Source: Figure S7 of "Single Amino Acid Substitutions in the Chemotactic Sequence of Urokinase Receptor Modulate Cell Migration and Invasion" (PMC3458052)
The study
The authors change one amino acid, Ser90, in the chemotactic sequence of uPAR to glutamic acid (S90E) or proline (S90P), express these variants in cultured human cells, and test what they do to signalling, adhesion, migration and invasion.

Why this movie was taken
It is one of a set of scratch-wound assays comparing parental, mock-transfected and uPAR-transfected HT1080 human fibrosarcoma cells. Here a stably transfected pool expresses uPAR S90E together with the cells' own wild-type uPAR. A confluent layer was scratched with a pipette tip and kept in medium with 10% serum at 37°C, 5% CO2. Single panel, transmitted light (the methods say inverted phase contrast), no fluorescent marker. One field was scanned every 30 min for a stated 20 h; the file has 39 frames and no printed clock. The fixed white rectangle and dashed line are drawn overlays; the line is labelled 675,68 µm (decimal comma).

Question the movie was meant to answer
How does the scratched area change over time in cells expressing this uPAR variant, and how do the cells around it behave?

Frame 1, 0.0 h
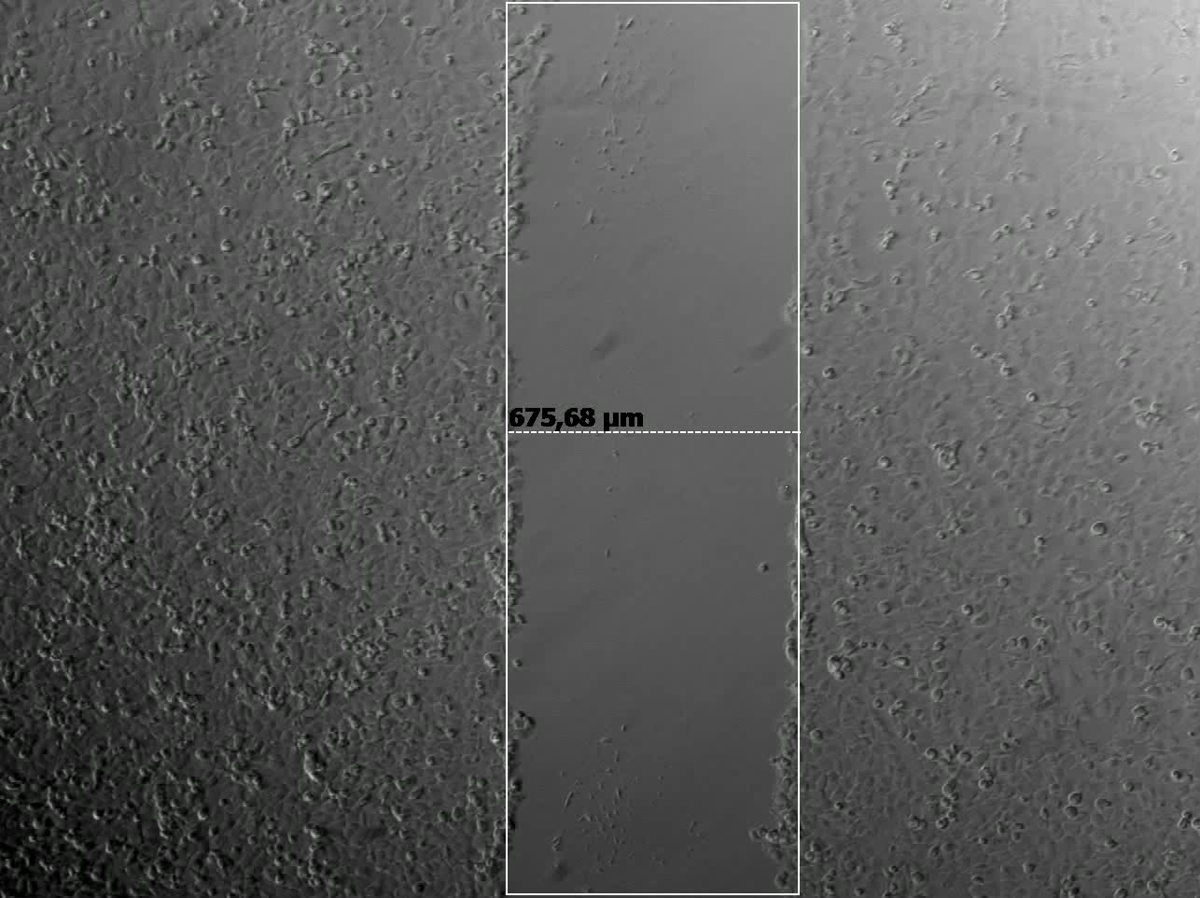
These are HT1080 fibrosarcoma cells, mesenchymal tumour cells that normally crawl largely as individuals, with actin-driven protrusions at the front, integrin adhesions to the substrate and a contracting rear. uPAR sits on their surface by a GPI anchor. It focuses urokinase proteolysis at the membrane and, having no cytoplasmic tail, signals through partners: it binds vitronectin, which serum supplies, and works with integrins and formyl peptide receptors. In other work, its Ser88-Tyr92 sequence drives the formyl-peptide-receptor interaction (PMC6704176). The S90E pool therefore asks whether putting a negative charge inside that sequence, over a background of wild-type uPAR, changes how cells invade free space. Closure could also include some proliferation, because 10% serum is present.

At this point the layer is freshly wounded and not yet responding. Flat, tightly packed cells cover both flanks, while the lane is nearly bare apart from small remnants, probably scraped debris. The margins are fairly straight and roughly follow the drawn 676 µm width, but clumps of rounded cells, probably pushed aside by the tip, overhang it by up to about 40 µm, so the bare lane is nearer 600 µm at most levels; no front extends into the gap. Many rounded cells dot the sheet, more on one flank; they could be mitotic, loosely attached or dying. Closing 600 µm in 20 h would require each margin to advance about 15 µm/h.

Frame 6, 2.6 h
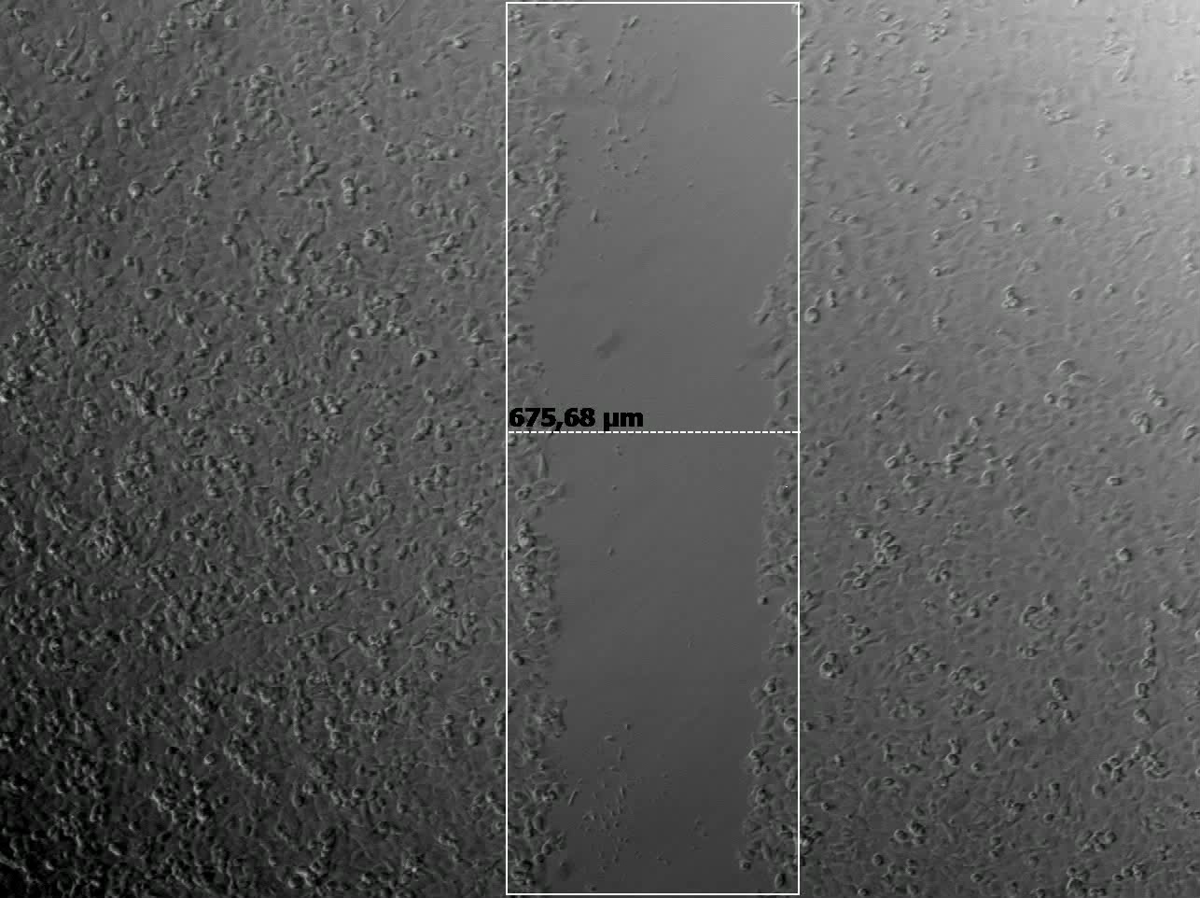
The cells at both margins have begun crawling into the wound, with little lag: entry is slight at 0.5 h, clear by about 1-1.5 h and still continuing. Through the middle and lower levels the left front now lies about 120 µm inside the outline and the right about 80-100 µm. Because clumps already overhung the outline at the start, the advance itself is smaller: about 80 µm on the left (30 µm/h) and 40 µm on the right (16 µm/h). Their mean, about 23 µm/h, exceeds the roughly 15 µm/h needed to close in 20 h. The upper right stretch has hardly moved, apart from one elongated cell that has entered alone.

The fronts are ragged, with rounded and elongated cells packed together and a few projecting ahead, which fits mesenchymal cells pushing forward semi-independently. Losing neighbours on one side probably lets Rac-driven protrusion point into the gap, with integrins and uPAR gripping serum vitronectin; none of this is resolved here. Division could add little in 2.6 h. The remnants within the lane stay put, supporting debris, whereas rounded cells across the flanks keep changing position, so many are probably alive and mobile or loosely attached. This speed alone says nothing about S90E.

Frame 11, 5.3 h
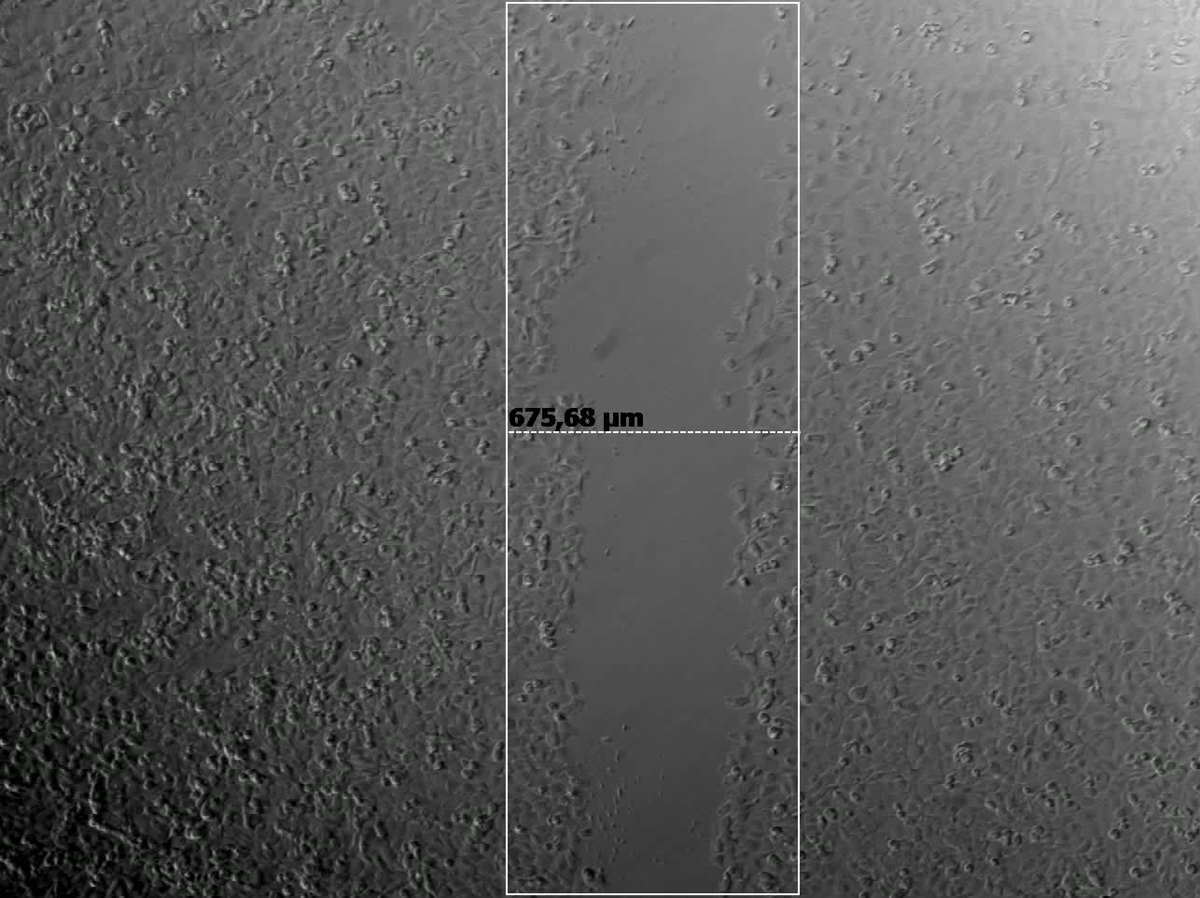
Both margins keep advancing at nearly the initial pace. Since 2.6 h each front has moved roughly 50-60 µm at most levels, about 21 µm/h against 23 µm/h before, and the two sides are now similar: the left has eased and the right has picked up. The wound therefore shows no brief burst; crawling is sustained over the first 5 h. The bare lane is now about 330-390 µm wide through the middle and over 400 µm higher up.

The late upper right stretch is now being entered by a few separate cells, so it was delayed rather than unable to move; local cell density or damage could explain that. Elsewhere the fronts stay uneven, with single cells or small groups ahead, but the invaded strips remain populated and no large gap opens behind them. Following cells therefore probably move up as leaders vacate space, with cell spreading contributing. Rounded cells in both flanks keep rearranging, so motility is not confined to the edge. Division may add cells by now, but none was scored in this interval.

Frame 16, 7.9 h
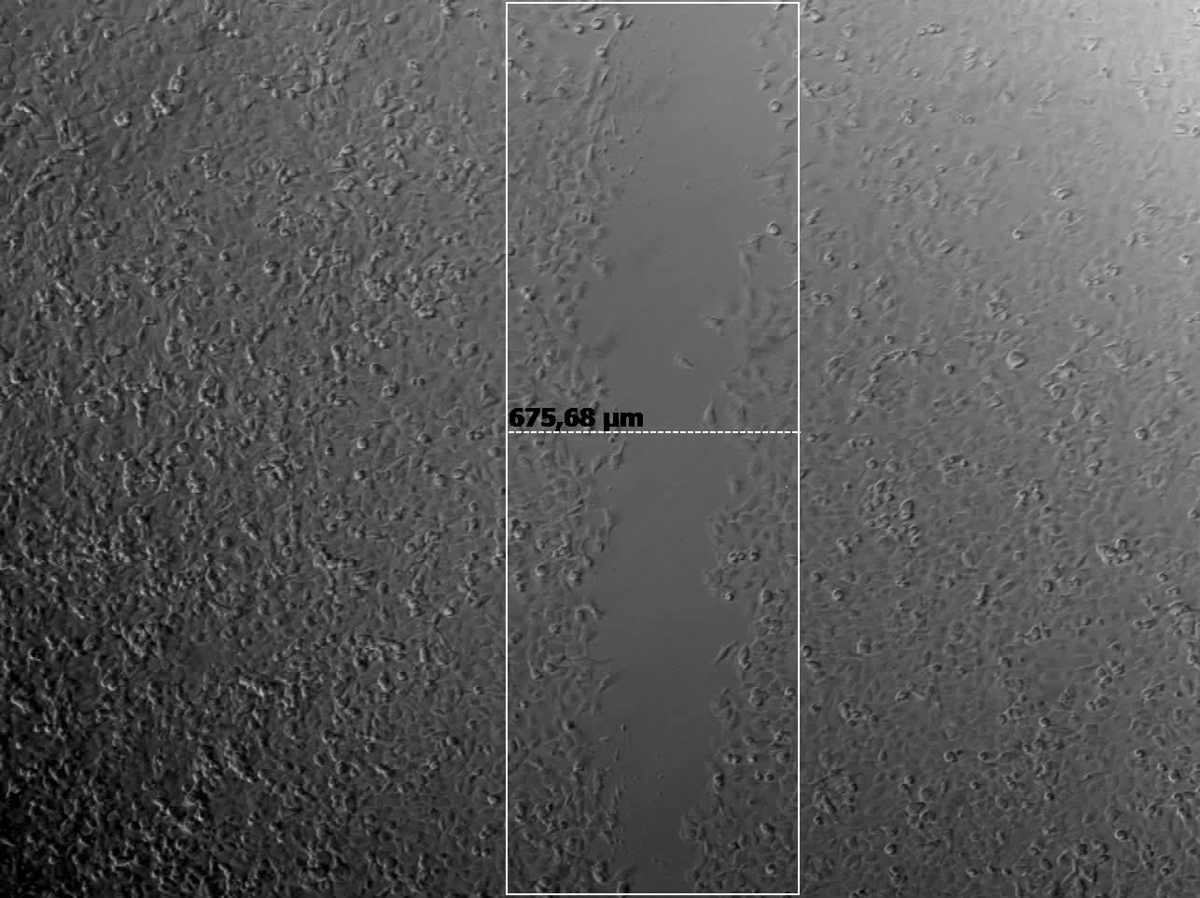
The two populations keep invading, but the pace begins to ease: averaged over the middle levels each front moved about 17 µm/h, down from 21. The loss is all on the right. The left front holds about 23 µm/h while the right falls to about 9-10 µm/h, and its upper stretch still lags with only scattered cells. The lane is now about 240-310 µm wide at most levels and narrower at the lower end.

Individual crawling is now clear. By 5.8 h several cells have separated from the right margin. One of them stretches a long process into the gap at 6.8 h, then rounds and falls back toward the margin by 7.4 h. Its neighbour keeps going, alone, at about 40 µm/h, roughly twice the speed of either front. This fits weak cell-cell cohesion in a mesenchymal tumour line, with each cell running its own protrusion-adhesion-retraction cycle, and shows that fronts advance more slowly than their cells can crawl, probably because steps are reversed or badly aimed. Some elongated cells at the upper left lie along the wound rather than across it. Invaded strips are looser than the sheet but still populated, so followers keep arriving. The flanks reshuffle without obvious streaming toward the wound; division was not scored in this interval.

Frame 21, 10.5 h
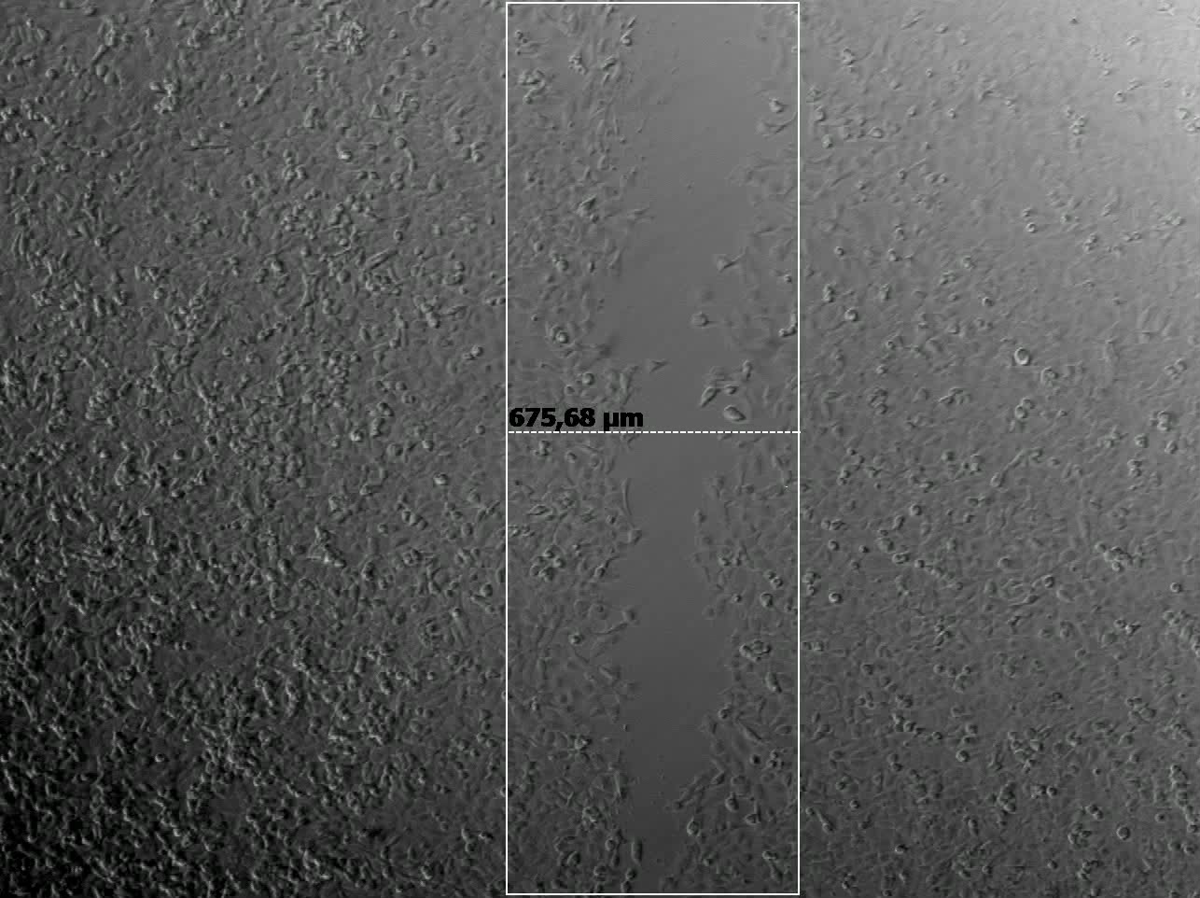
Both populations are still invading, slightly more slowly than before: about 15 µm/h per front, with left (about 17) and right (about 14) less unequal. The bare lane is now about 140-225 µm wide through the middle levels. With less distance left, this could still close most levels by 20 h. At the lower end the fronts are within about 60-100 µm, with no sustained contact yet. The upper stretch remains near 300 µm, although more cells have entered from the right, and just below it that front has advanced clearly.

The cell that stood alone ahead of the right front has crossed the gap. It can be followed in every frame, moving at about 40 µm/h until 10.0 h, when it reaches the neighbourhood of the left front and stops progressing; at 10.5 h it has stepped back slightly. A single cell thus covered about 200 µm in under 5 h, so the fronts are not limited by what individual cells can do. Slowing may instead reflect lower local density or poorly sustained direction. Several cells lie along both margins, but edge cells are on average no more aligned with the wound than those behind them. The flanks keep reshuffling; division was not scored in this interval.

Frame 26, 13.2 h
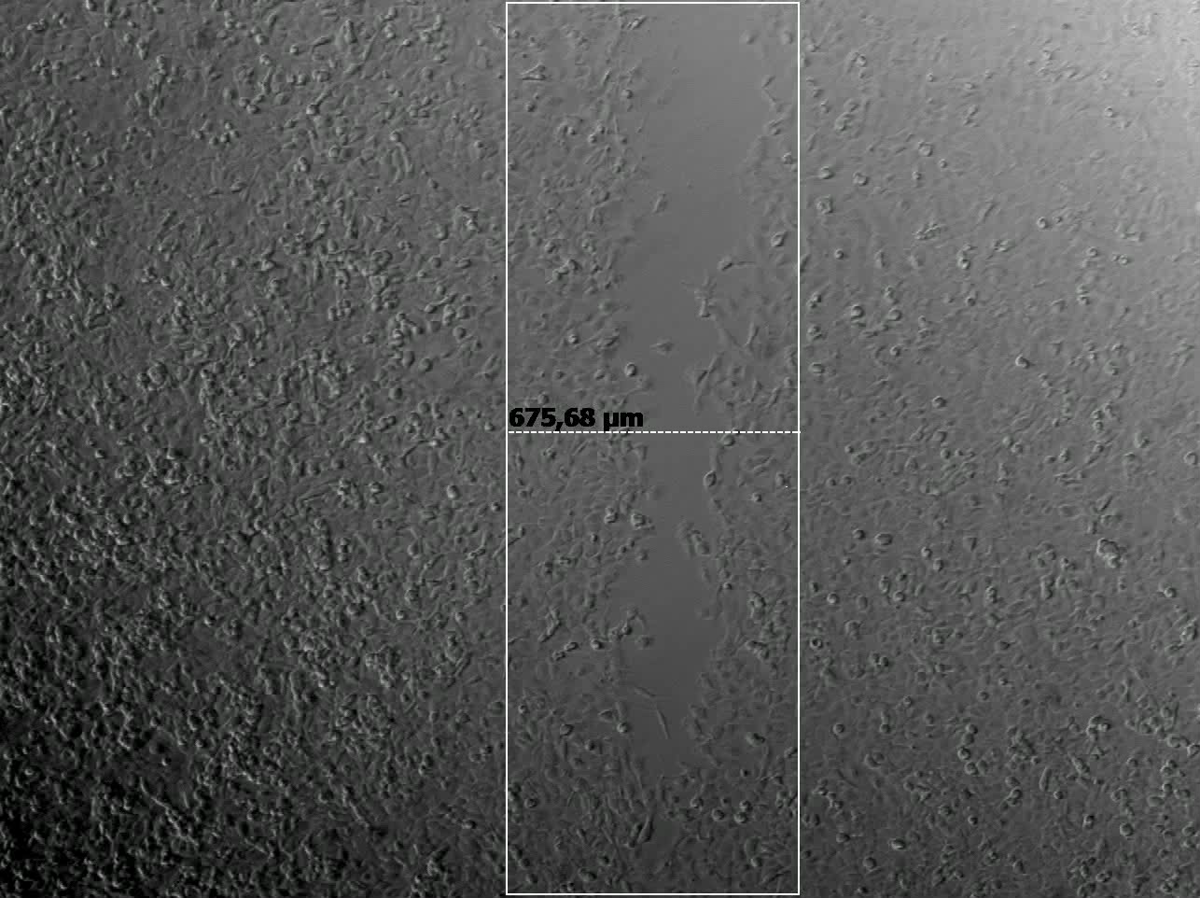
The two populations have met at the lower end: at about 12-12.6 h cells bridge the lane there, and by 13.2 h they populate its lowest 300 µm or so. No seam is visible, so cells from both sides have probably intermingled rather than halting on contact, although their origins cannot be traced. This is where the fronts were already closest, so a local head start explains the closure without any coordinated pull.

Elsewhere invasion slows markedly and becomes patchy, to about 10 µm/h per front from 15. The middle lane has narrowed to about 100-150 µm, the level above the line is still about 200 µm, and the top is wider again.

Division now shows at the front itself. A leader on the upper right, polarised with a trailing process at 10.5 h, rounds up by 11.6 h, is a pair of small round cells at 12.1 h and two flattening cells at 12.6 h: almost certainly mitosis. A second leader just below becomes a similar doublet by 12.6 h. The branched cells leading the upper right at 13.2 h are probably these daughters respreading. Division therefore adds cells to the invading edge, while each rounding briefly takes a leader out of crawling; how much either matters overall is unmeasured. Motility persists, with single cells ahead of the left front.

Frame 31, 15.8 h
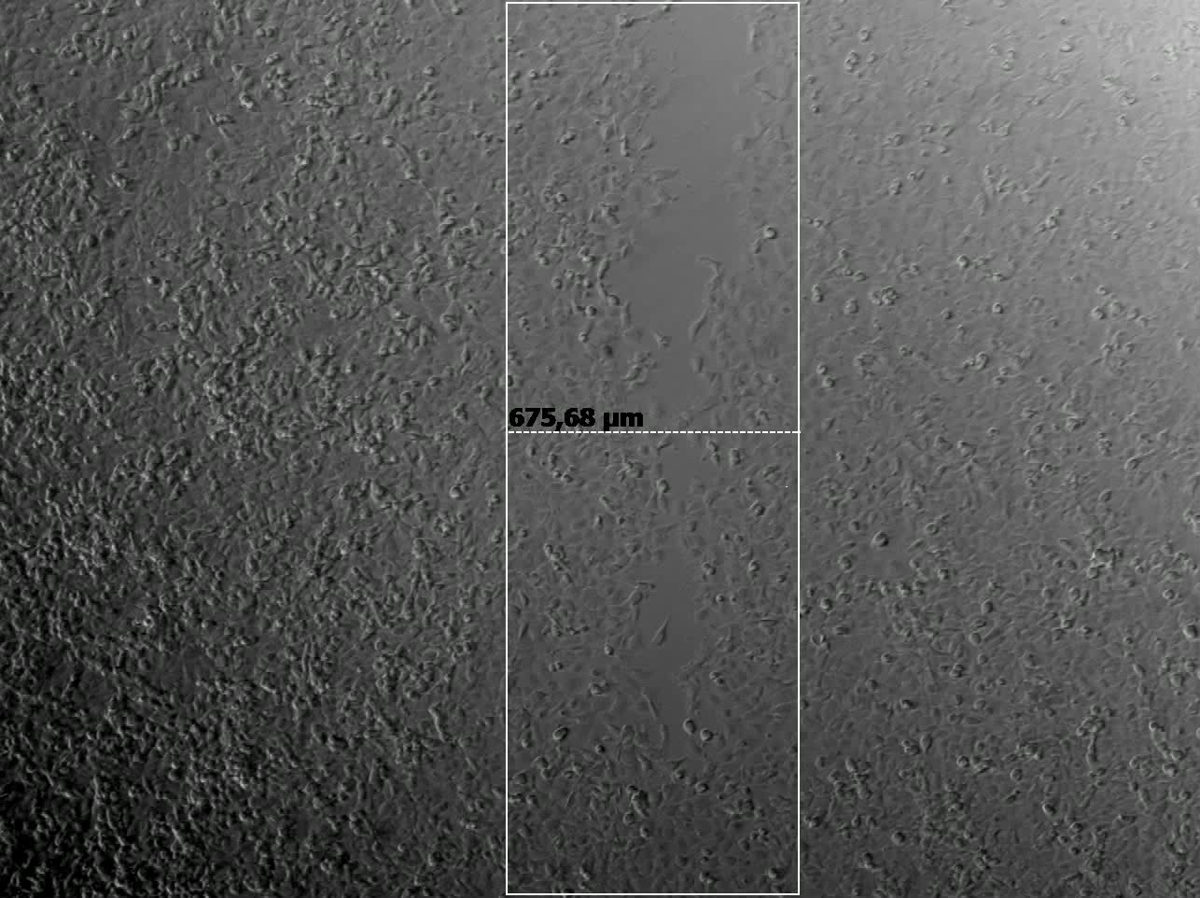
Both populations are still invading, and the pace holds: averaged over levels still open, each front moves about 9 µm/h, close to the 10 µm/h before. The average hides strong local differences. The bare lane has narrowed from about 130-150 to 60-70 µm just below the drawn line, and from about 200 to 125 µm in the wider pocket lower down, roughly 12-16 µm/h per front, while the level well above the line has barely changed at about 200 µm. The fronts are now nearly touching at several middle levels, so the opening is pinching into an upper lane and a small lower pocket. Uneven local advance by semi-independent cells would produce this. The middle could close by 20 h.

At the top the lane has narrowed to about 200 µm. Right-hand leaders, where cells divided earlier, now look elongated along the lane, though edge cells as a whole are no more aligned this way than those behind. A spindle-shaped cell sits alone in the lower pocket. It came from the left front: a compact cell at that edge at 12.6-13.2 h separated from its neighbours over the next 1-2 h and elongated in the open space. Flank cells keep rearranging without visible streaming; the earlier divisions mean proliferation adds cells, by an unmeasured amount.

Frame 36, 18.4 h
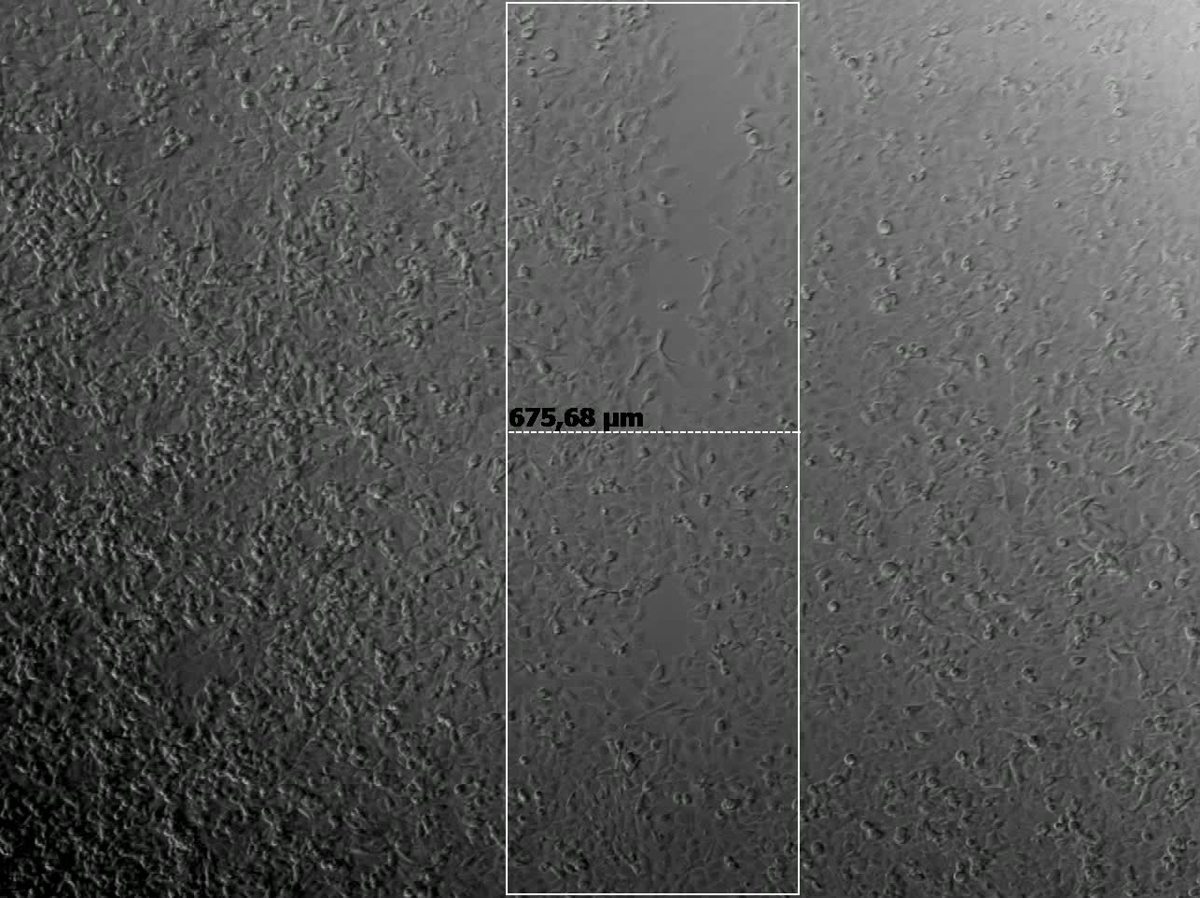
The two populations have now joined through the middle, splitting the remaining wound into an upper lane and an enclosed lower pocket. Cells first bridge the narrowest level, a little below the drawn line, at about 16.3 h, and the small opening left above that bridge fills by about 17.4-18.4 h. The bridge persists without a visible seam, again fitting intermingling, although cell origins remain untraceable.

The pocket is filling mainly from its ends: it has shortened to roughly 180 µm but is still about 130 µm across. Uneven entry by individual cells explains this better than an evenly tightening ring. The spindle-shaped cell that stood alone there has crawled down the pocket and, by 17.9 h, joined its lower rim, so at least this cell filled space by leaving the open centre for the edge. On the left rim another cell rounds up at 16.8 h and is lobed or doubled at 17.4 h, probably a further division. Elongated cells stretch across the lane below the pocket, so alignment along the wound is not general.

Higher up, a branched cell sits in the opening, while the top has narrowed from about 200 to 150 µm, near 10 µm/h per front, too slow to close by 20 h. Deep in the left flank, a smooth patch becomes clearer, perhaps local thinning or flatter cells.

